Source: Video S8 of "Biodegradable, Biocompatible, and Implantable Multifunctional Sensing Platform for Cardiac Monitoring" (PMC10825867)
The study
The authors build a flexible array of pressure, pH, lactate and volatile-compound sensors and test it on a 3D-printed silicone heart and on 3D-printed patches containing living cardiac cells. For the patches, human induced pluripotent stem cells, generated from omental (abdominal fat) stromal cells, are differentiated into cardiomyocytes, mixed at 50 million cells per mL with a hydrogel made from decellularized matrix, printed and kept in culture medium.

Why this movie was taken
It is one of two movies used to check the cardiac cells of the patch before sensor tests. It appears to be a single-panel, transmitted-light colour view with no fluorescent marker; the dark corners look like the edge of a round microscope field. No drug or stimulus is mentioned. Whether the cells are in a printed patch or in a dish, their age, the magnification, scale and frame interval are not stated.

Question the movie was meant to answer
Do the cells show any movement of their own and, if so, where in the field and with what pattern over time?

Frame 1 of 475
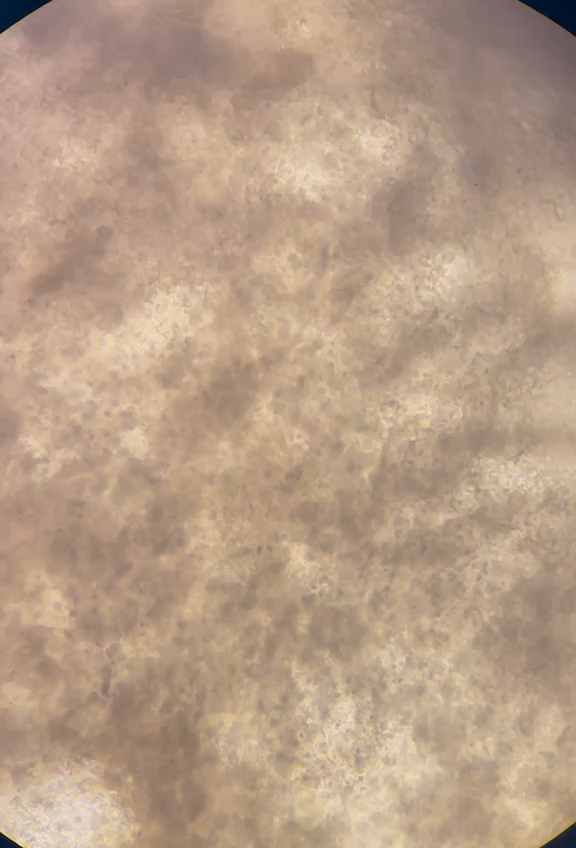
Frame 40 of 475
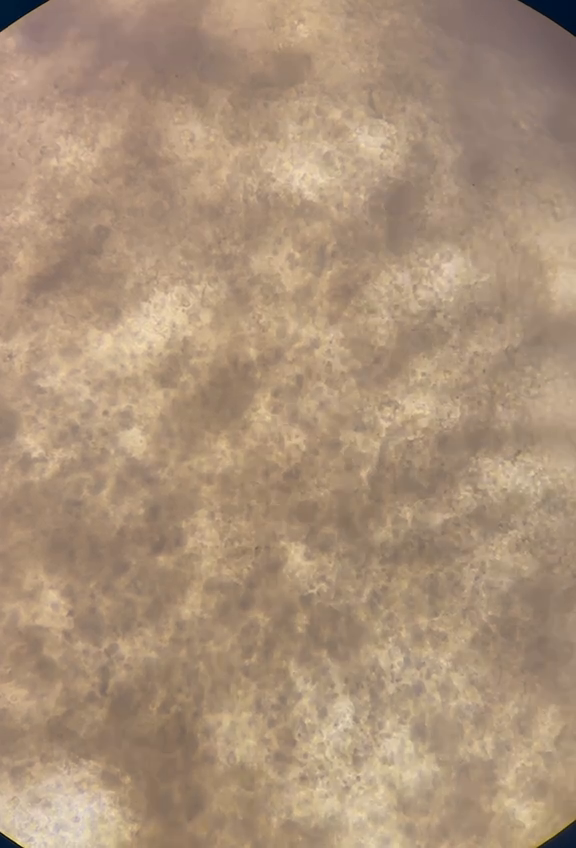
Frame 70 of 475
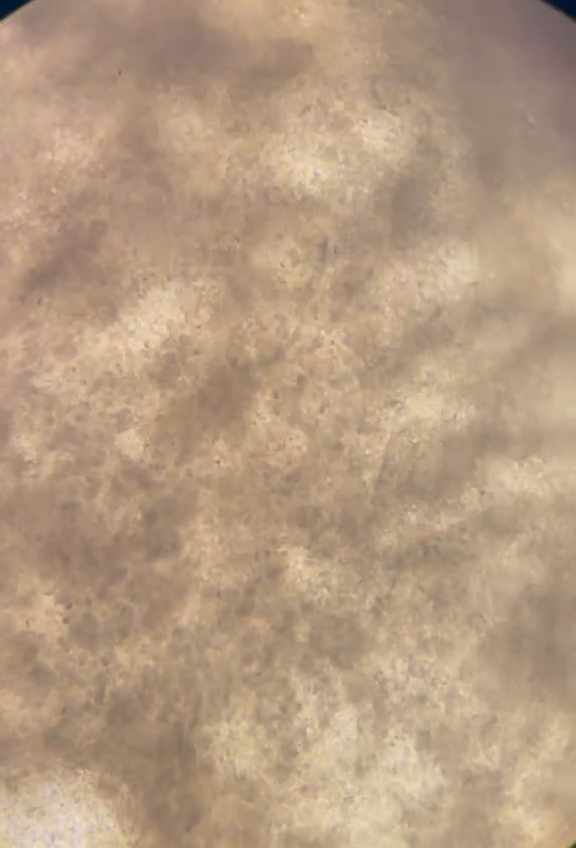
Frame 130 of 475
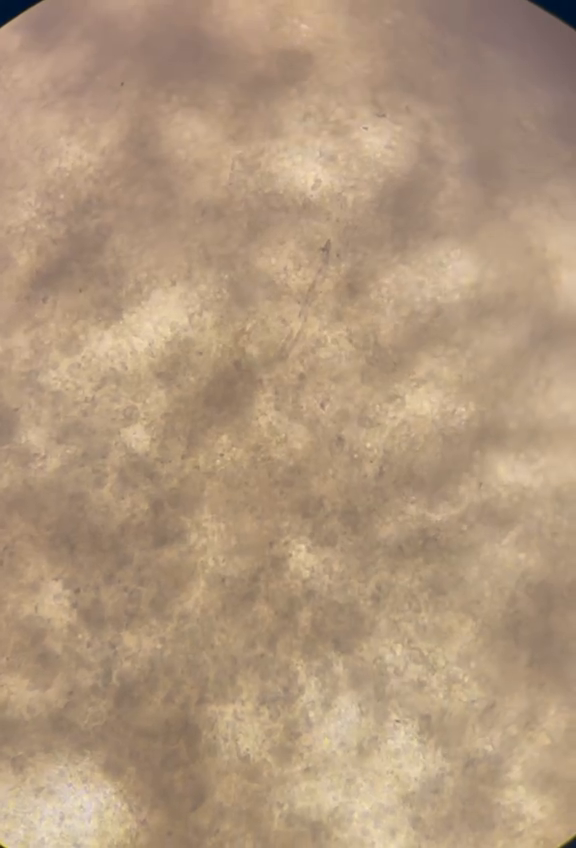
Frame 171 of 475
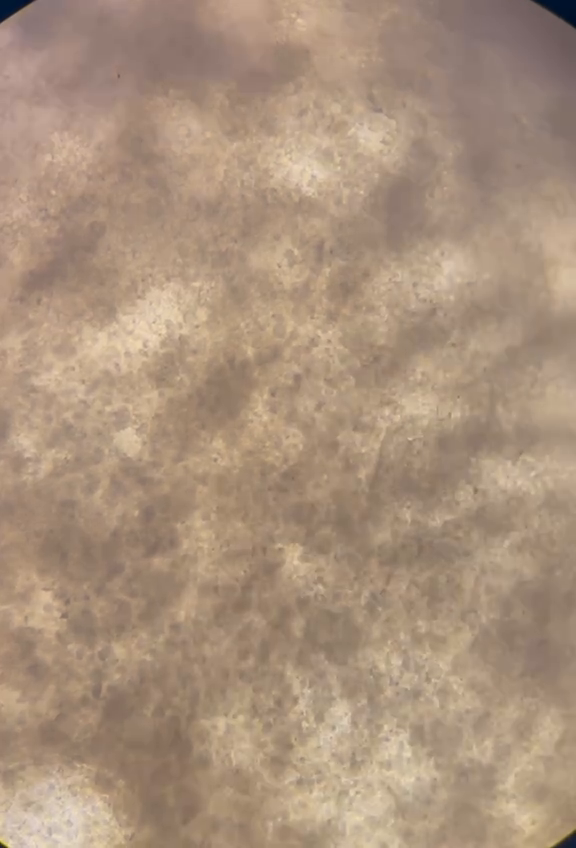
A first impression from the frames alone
Rigid slides and true beats together form a nearly regular series, with only about every third event a local contraction. The notes treat the whole-mass slides as separate nuisances. Placed on one time line with the beats, the events peak near frames 15, 65, 127 (beat), 180, 238 and 293 (beat). The gaps are about 50, 62, 53, 58 and 55 frames, and the first two beats are 166 frames apart, close to three such steps. The slides go toward the top of the field, the same direction in which beats drag the lower tissue, and last roughly 20 to 30 frames including return. The field edge largely does not follow them. My guess is that tissue outside the view beats fairly regularly and tows this region passively, while excitation invades it only about one time in three (3:1 exit block, or poor coupling across a printed strand or fold). The apparent slow rhythm would then be filtered conduction from a faster pacemaker and not slow pacemaking. Only six events support this, slide times are approximate, and the slide near frame 65 overlaps a zoom. Periodic stage, medium or operator movement is the main rival.

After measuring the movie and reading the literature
Tissue slides and beats share no lasting rhythm
Between true beats the printed heart tissue makes small, almost rigid slides, but the even rhythm they seem to form with the beats holds only in the first 300 of 475 frames, so this movie does not support a hidden faster pacemaker with two of every three signals blocked.

The regular series fails in the rest of the same movie, and the cause of the slides could not be tested with these files.

The tissue moves in two ways. Four times it contracts: in the three complete beats the lower tissue is pulled up by 18 to 23 pixels and the top by 2 to 6.5, giving about 3% vertical shortening. Six times between beats the whole visible mass shifts up by 3 to 6 pixels and returns; one of these overlaps a zoom. The first reader was right that the slides are real and are mostly not followed by the field edge. They are nearly rigid: projected on the beats' strain pattern, five of five clean slides score at most 0.05, while left-out beats score 0.92 to 1.04. They are not perfectly rigid, since four of five exceed event-free stretches slightly. The kymograph shows both kinds of event.

Up to frame 300 the six events are more even than random times (p about 0.001 to 0.01), in a window chosen after looking. The remaining 175 frames are a fair test. A 55.5-frame step predicts 348, 403 and 459; none has an event peak. Events come at 324, 362, 442 and 471, missing the grid by 16.7 frames on average, and 80% of random series do as well or better. Beat spacings are 3.0, 1.2 and 2.0 steps; four of ten events are beats. One of two spacing tests over the whole movie still gives p = 0.02, the other 0.19, so mild evenness beyond chance is not ruled out. Steady pacing with fixed 3:1 block is.

In the whole-patch movie S7, nearly every moving block shares one rhythm, with 2% of power at one third of it. That is one other recording, too short and too different in view to exclude block here.

The slides may be mechanical: zoom, drift and illumination swings suggest hand-held filming, and S14 shows patches lying in medium. But four correlation tests missed significance. They may equally be irregular contraction outside the view: the rise is nearly as fast as in beats, and a faint beat-like strain is present in four of five.

The authors use S8 to show beating cells in the patch and plot none of its motion in the figures seen. The nearest related patch paper reports a short conduction delay at a vessel. No new biological finding is established.

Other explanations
(1) Irregular contraction outside the view tows the field, about 45%. FOR: slides pull upward like the beats; 20-80% rise is 4 to 8 frames against 4 in beats; 4 of 5 clean slides show a small beat-like strain of about 2 to 5% of a beat. AGAINST: no source is in view; only upward events were searched, so shared direction is weak evidence; the largest slide (324) has no beat-like strain (-0.007).
(2) Regular distant pacemaker with 3:1 exit block (the finder), about 3%. FOR: first 6 events, and beat gaps 1 and 3 (3.01, 1.98 steps). AGAINST: 4 of 4 held-out events off grid on average no better than chance, beat gap 2 of 1.23 steps, 4 of 10 events are beats; S7 shows no one-third rhythm. A pacemaker that changed rate after frame 300 cannot be excluded, but is then no longer the regular series claimed.
(3) Weak local contraction during slides, about 5%. FOR: faint strain in 4 of 5. AGAINST: at most 5% of a beat.
(4) Camera motion or zoom alone, about 2% for the 5 clean slides: field stop moves far less than tissue. Open for frame 65.

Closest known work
Nearest opened: PMC6548966 (by keyword), omentum-gel printed cardiac patches. Calcium signal propagates at over 10 cm/s with a short delay across a 300 micrometre vessel. Same kind of patch; no block or slides in the passages read.
PMC8178324 (by keyword): two hES cardiomyocyte clusters, once joined, beat at a longer and more variable interval. Slow variable rhythm without a need for 3:1 block; different system.
PMC13710728 (by keyword): conduction block mapped in engineered heart tissue under acquired long-QT conditions; electrical mapping, not motion.
PMC6895104 (opened, keywords not matched) and PMC5805275 (abstract only): motion analysis methods.
Left as new: no established finding; only the untested possibility of uncoupled contraction outside the view.

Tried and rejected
First tracking run failed on a software argument; a later run failed on an empty baseline window (rerun). First tracking lost lower rows in large beats and was repeated with a wider search. My first strain null was contaminated by neighbouring beats (range -0.34 to 0.00); a cleaner null (mean -0.014, SD 0.009, max 0.004) shows that slides are not perfectly rigid, so I lowered the mechanical explanation from 60% to 45%. Illumination and field-stop correlations did not reach significance. The last beat is cut by the file end. Frame rate is unknown. Literature searches found no match to this pattern.

